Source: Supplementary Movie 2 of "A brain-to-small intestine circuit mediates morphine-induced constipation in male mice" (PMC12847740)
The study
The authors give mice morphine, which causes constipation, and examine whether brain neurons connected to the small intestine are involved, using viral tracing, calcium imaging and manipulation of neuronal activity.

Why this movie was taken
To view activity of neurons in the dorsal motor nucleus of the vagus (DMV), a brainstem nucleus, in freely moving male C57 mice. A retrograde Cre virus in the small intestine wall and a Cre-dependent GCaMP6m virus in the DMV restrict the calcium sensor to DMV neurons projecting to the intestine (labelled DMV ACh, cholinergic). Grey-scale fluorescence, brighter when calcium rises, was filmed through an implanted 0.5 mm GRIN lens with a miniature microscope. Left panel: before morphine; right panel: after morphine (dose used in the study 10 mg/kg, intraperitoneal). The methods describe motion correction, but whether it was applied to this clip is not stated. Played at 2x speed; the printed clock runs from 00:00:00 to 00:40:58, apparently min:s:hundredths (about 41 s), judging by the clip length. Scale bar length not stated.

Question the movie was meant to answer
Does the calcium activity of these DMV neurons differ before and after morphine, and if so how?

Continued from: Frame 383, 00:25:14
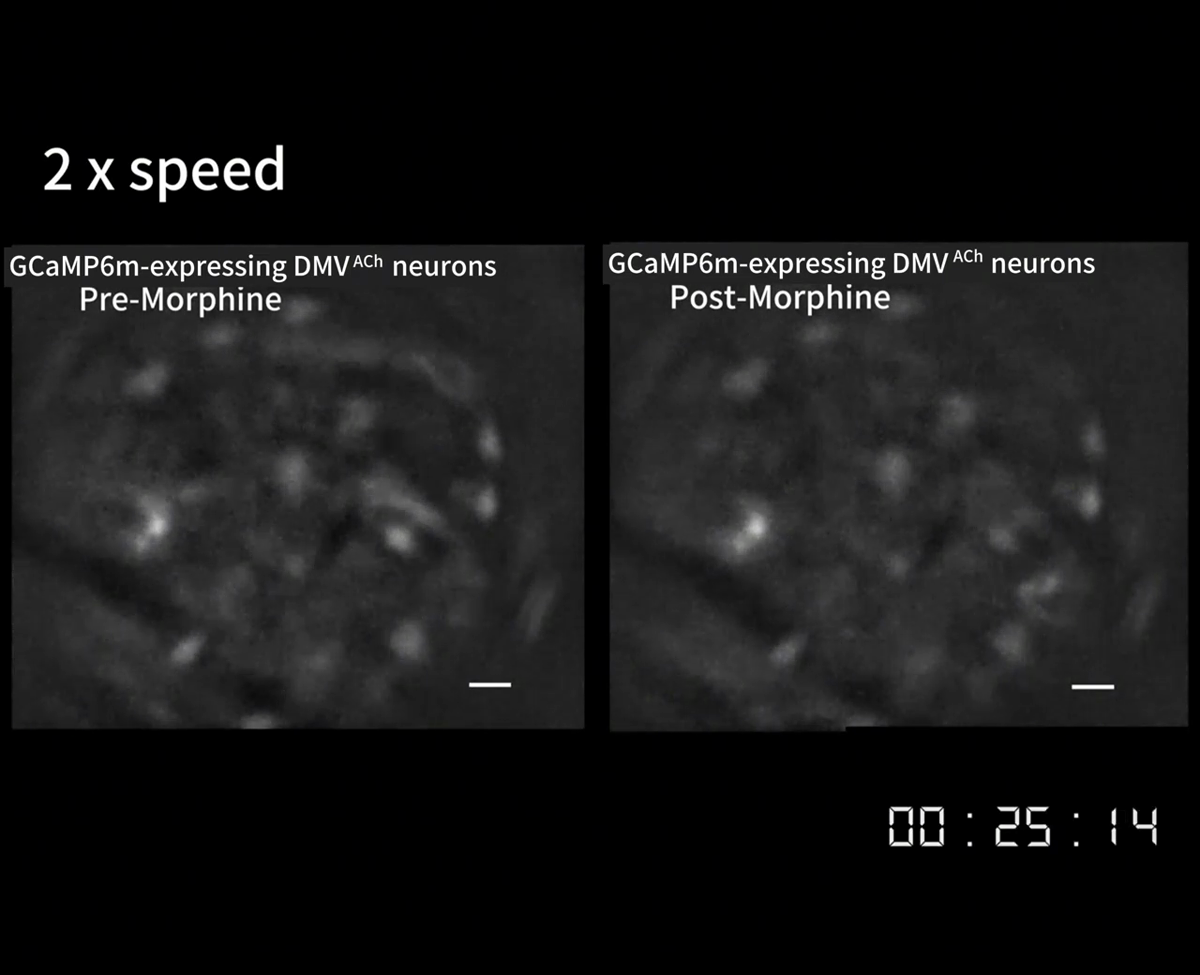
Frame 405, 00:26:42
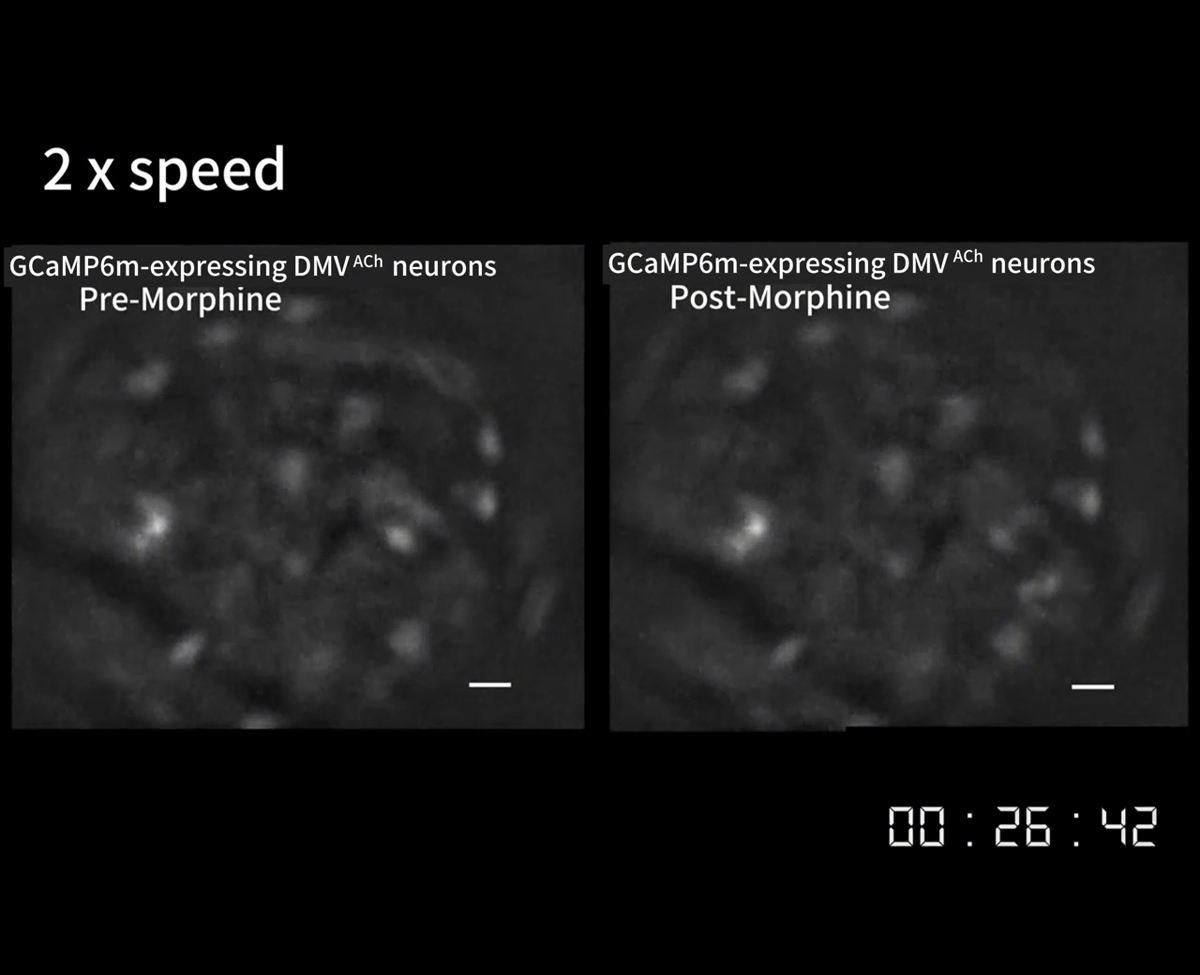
Before morphine, the elongated vagal motor neuron, or overlapping pair, continues toward rest, its profile losing brightness gradually until it is mostly diffuse by 26.7 s. The small bright cell beside it and the central cells stay compact and steady, so local calcium clearance fits better than a shift of the whole field. Spread over more than a second of clock time, and perhaps twice that in real time, the decline probably reflects firing that tapers off as well as slow GCaMP6m unbinding.

The process-like streak beside the brightest neuron also fades, becoming hard to see by about 26.2 s, while that cell keeps its crescent. A dendrite returning to rest could explain this, although a slight local depth change is still possible. The upper-field band persists and weakens only late, so these signals end at different times.

After morphine, the neuron beside the lower right cluster keeps its curved profile. For this moment, the clearest sustained cellular signal is therefore on the morphine side, which further weakens a simple suppression reading.

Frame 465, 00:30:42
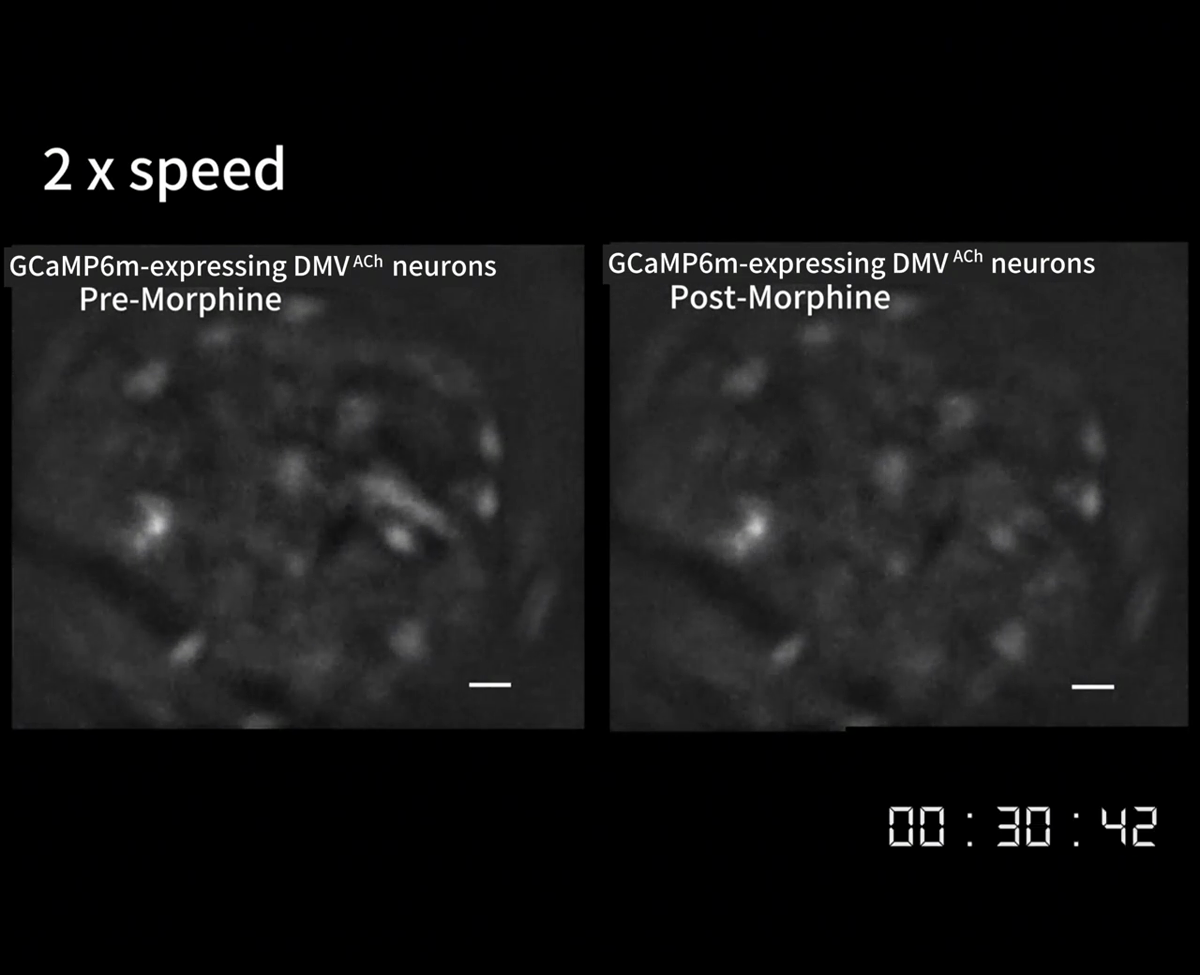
Before morphine, the elongated vagal motor neuron, or overlapping pair, starts another calcium rise. Its profile stays diffuse until about 28.0 s, brightens by 28.7 s and keeps sharpening to 30.7 s, while the small bright cell beside it and the central cells hold steady. A climb this gradual suggests that repeated spikes are adding calcium faster than it is cleared. After the clear rises near 6 and 15 s, this supports irregular bouts of activity, whether intrinsic or driven by synaptic input. The upper-field band fades late as this neuron brightens, so the two probably do not share one signal.

After morphine, the neuron beside the lower right cluster returns toward rest, its curved profile weakening from about 28 s and nearly gone by 30.7 s. Having stayed bright for roughly 10 s, it probably fired repeatedly rather than in one short burst. The clearest active cell is now on the pre-morphine side again, so which side looks livelier depends on the moment sampled.

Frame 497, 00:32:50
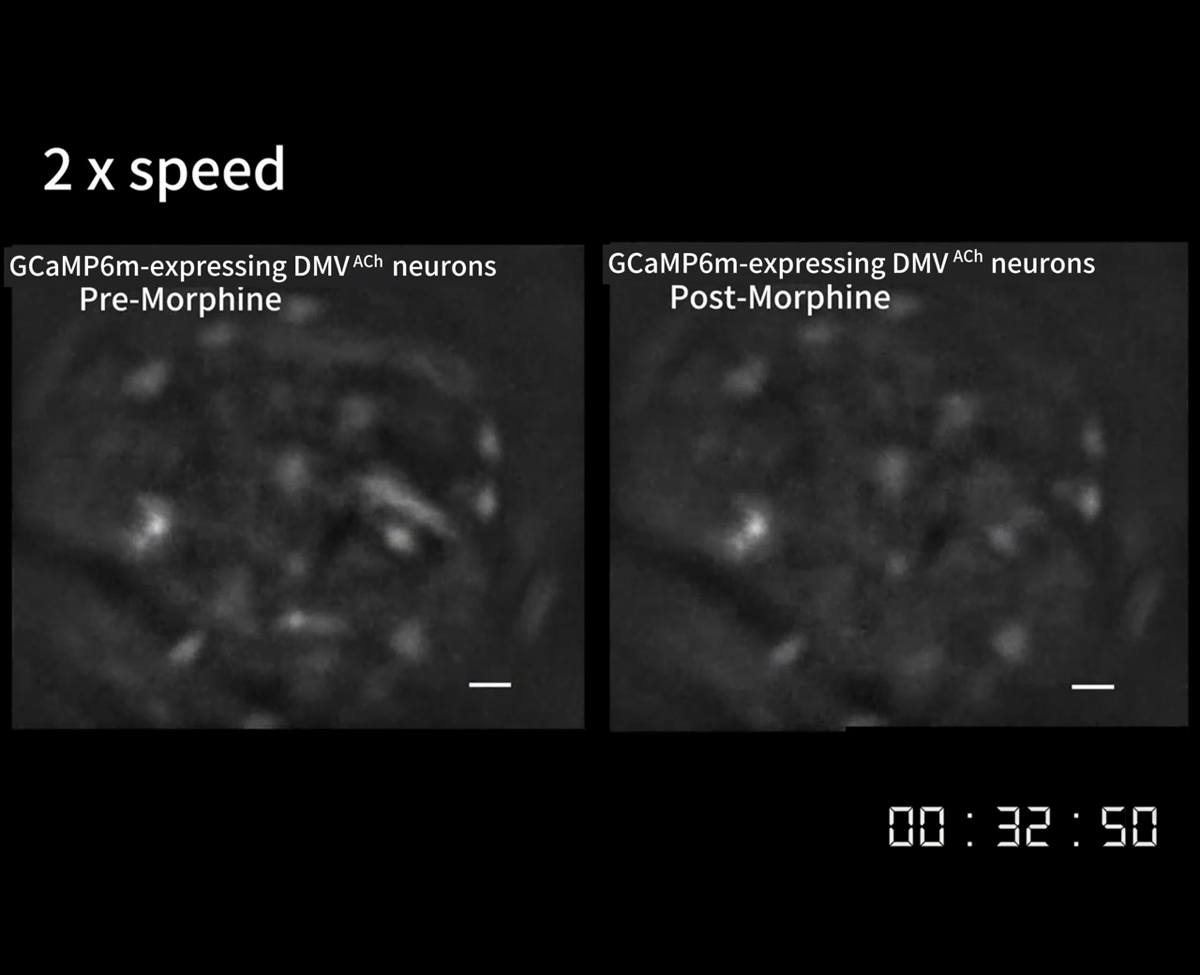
Before morphine, another labelled vagal motor neuron, or a process of one, probably raises its calcium in the lower field, between the cell at the end of the vessel-like band and the cell near the lower right cluster. A weak rise comes and partly goes between about 31.0 and 31.7 s; the signal then climbs steeply from 31.8 s and is a bright point with a short tail by 32.6 s that persists. The point and tail could be a small cell body with a dendrite, and a diffuse patch beside it brightens in step. Neighbouring cells keep their shape and brightness, so a local burst of spikes fits better than the whole-field displacement seen near 22.6 s, though a local depth change is possible.

The upper-field band dips near 31 s and returns from about 31.3 s while the elongated neuron stays bright, so the two can overlap despite their different timing.

After morphine, the neuron beside the lower right cluster finishes returning to rest and no new cell lights up. Several sites are now active before the drug and none clearly after it, which again favours quieter activity on morphine, for this moment.

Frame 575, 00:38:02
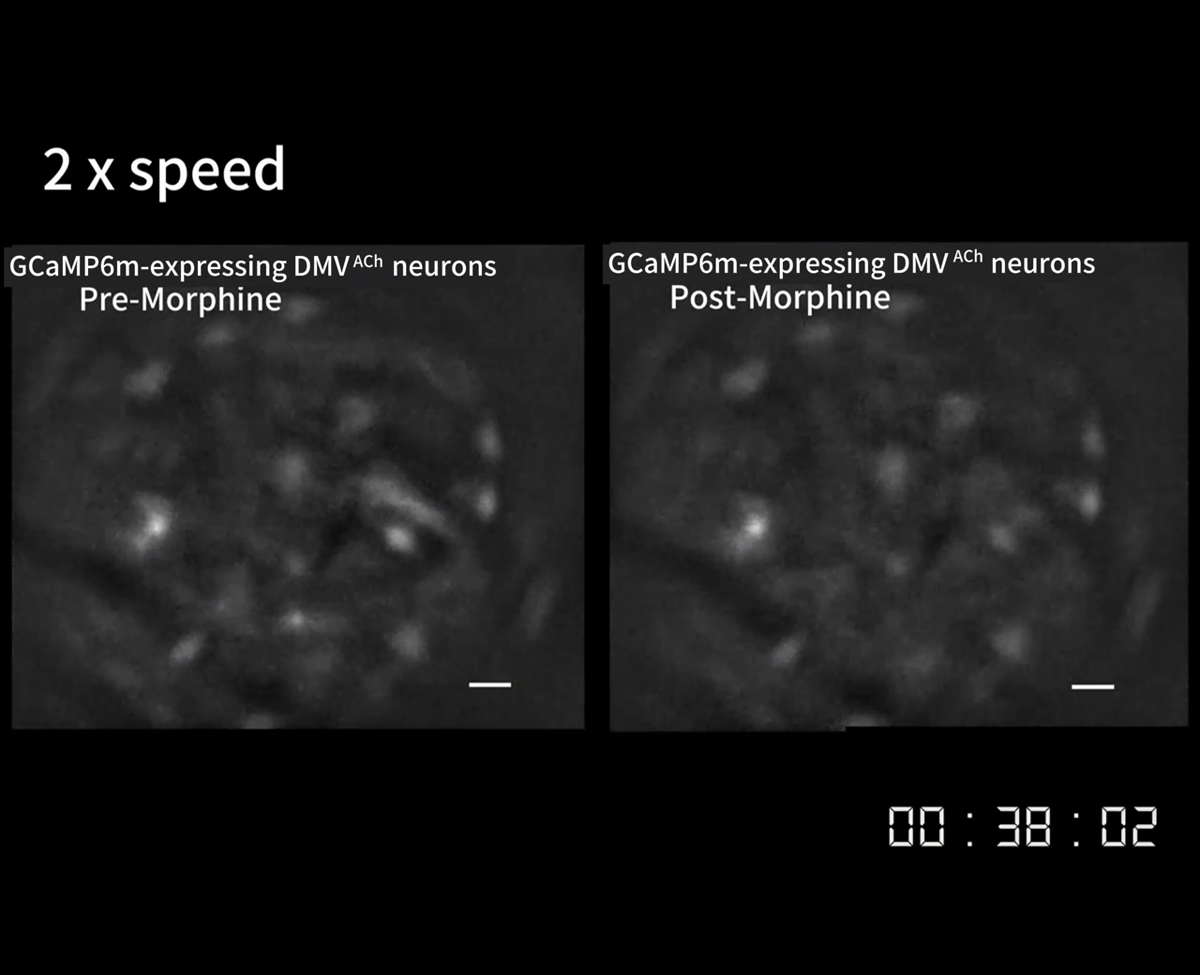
Before morphine, the lower-field vagal motor neuron or process sustains its calcium. Its bright point and tail stay close to their plateau for the whole interval, sinking by only a few percent late. The signal has now lasted over 5 s of clock time, long for one brief burst, so repeated firing probably holds it up, though a lasting depth change is possible. The elongated neuron, or overlapping pair, dims only slightly, so its bout spans roughly 10 s. The curved neuron beside the lower right cluster, quiet since about 23 s, rises again briefly from 37.1 s, peaks near 37.6 s and starts to fade, so it too fires in separate bouts.

After morphine, a short streak appears between the brightest neuron and the vessel-like band from about 37.5 s, peaks near 37.8 s and is already fading by 38.0 s. Its fast rise and slower fall fit a calcium transient in a process or elongated cell. The lower lobe of the brightest neuron dims at about the same time while its core does not, so a small local shift is possible. The neuron beside the lower right cluster stays at rest. A long quiet stretch thus ends in one brief event on the drug, which favours reduced rather than absent activity.

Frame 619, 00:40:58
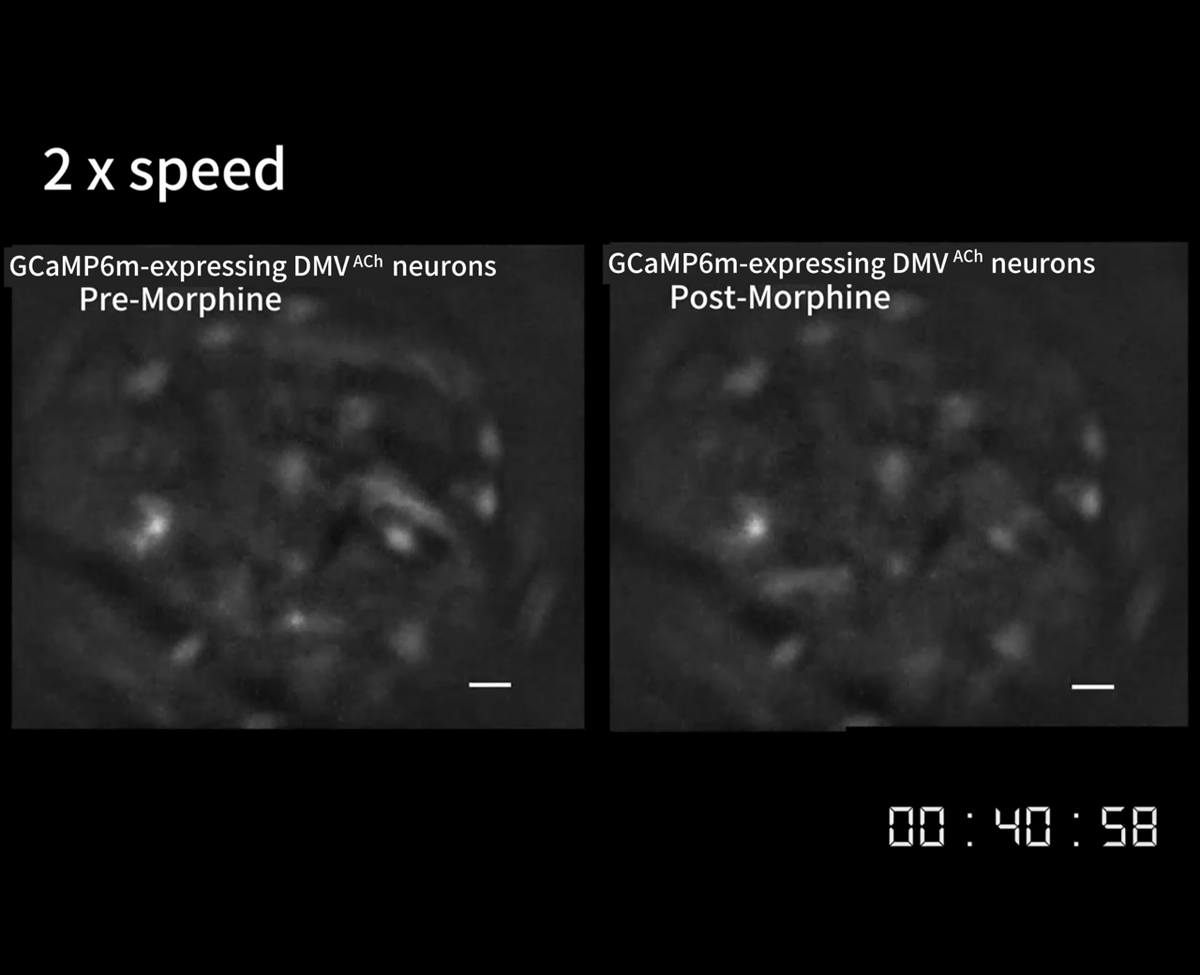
After morphine, calcium probably rises again in the process or elongated vagal motor neuron between the brightest cell and the vessel-like band. Its first brief signal has decayed by 39.0 s; a new streak forms by 39.4 s, dips, then strengthens from 39.9 s and persists to the end. Most cell bodies stay steady, so local firing or synaptic input fits. The brightest neuron's core also holds, but its lower lobe loses about a third of its brightness since 37 s, so a local depth change, or calcium clearing from a neighbour, may contribute. Slight darkening along the streak's edges probably comes from background filtering. A similar streak appeared near here before morphine.

Before morphine, the lower-field point and tail drop sharply from 38.1 s, partly recover from 39.4 s, and the upper-field band dips and returns with them while cell bodies hold steady. A shared input pausing and resuming could do this, as could a slight local shift. The elongated neuron stays bright.

Overall, more sites rise before morphine and bouts there recur more often, suggesting reduced but not abolished activity on the drug. One short clip per condition, with some tissue movement, cannot establish that or show where morphine acts.

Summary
These vagal motor neurons carry the brainstem's parasympathetic output to the intestine. Calcium entering with their spikes brightens GCaMP6m, which smooths firing into slow rises and falls. Most cell bodies held a steady level throughout, compatible with either rest or regular firing; in mouse brain slices DMV neurons fire spontaneously at about 0.6 spikes per second (PMC8573421).

Before morphine, an elongated neuron, or overlapping pair, rose near 6 s, 15 s and 28 s, with the last bout still present at 41 s. A streak beside the brightest neuron lasted from about 2 to 26 s, and another near the vessel-like band from about 12 to 22 s. An upper-field band flashed on near 13, 19, 20 and 21 s, then stayed on from about 24 s with dips. A lower-field point with a tail appeared near 32 s. A curved cell beside the lower right cluster was active from about 14.5 to 22 s and briefly near 37.5 s. Near 22.6 s the tissue shifted and returned, a movement rather than firing.

After morphine, fewer sites changed, and several changes were losses. An upper-field band faded within 2 s, the elongated cell's counterpart stayed bright until about 7.5 s and then fell to rest, and the small bright cell beside it lost nearly half its contrast between about 9 and 18 s. The curved cell's counterpart faded early, rose again from about 18.5 s and stayed bright to about 30 s. A streak near the vessel-like band flashed near 37.7 s and returned from about 39.4 s.

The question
The movie answers partly. Activity differs in pattern: before morphine more sites rise and bouts recur more often, and the area whose brightness varies strongly is roughly four times larger, the movement near 22.6 s left out. That suggests reduced but not abolished activity. The frame at 12:58 shows streaks only before the drug, and at 40:58 three sites are bright before it (elongated neuron, upper band, lower-field point) against one streak after. The frames at 22:26 and 26:42 argue against silencing, because the curved neuron is active after morphine.

Most cell bodies look alike in both recordings. One short clip per condition, no saline control, possible depth changes and uncorrected brightness prevent a firm conclusion. Mechanism is open: opioids also act on µ-opioid receptors in the gut's own nervous system (PMC5399635), so vagal neurons could change as cause or as consequence.

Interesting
First, active sites mostly rise at different times, and the elongated and curved neurons seem to differ in opposite directions across conditions: the elongated one is raised for longer before morphine, the curved one for longer after it. Gut-projecting neurons may receive separate inputs, with morphine affecting some more than others. Confidence is low to moderate; matched traces from many cells and animals, with saline and naloxone, would test it.

Second, some signals last roughly 5 to 10 s of clock time, longer than one brief burst should, whereas the upper-field band at first rises within about 0.3 s and decays over about a second. Long signals may therefore be trains of such transients, driven by gut input or intrinsic excitability. Confidence is moderate for the duration, low for the cause. Imaging with intestinal pressure recording, then repeating it with vagal afferents silenced, would separate these.

Third, a streak between the brightest neuron and the vessel-like band appears before morphine near 12 s and after it near 37.7 and 39.4 s. One dendrite or elongated cell may be active in both states, though a recurring depth change is possible. Confidence is low to moderate; a calcium-insensitive second fluorophore and two-photon imaging could decide.

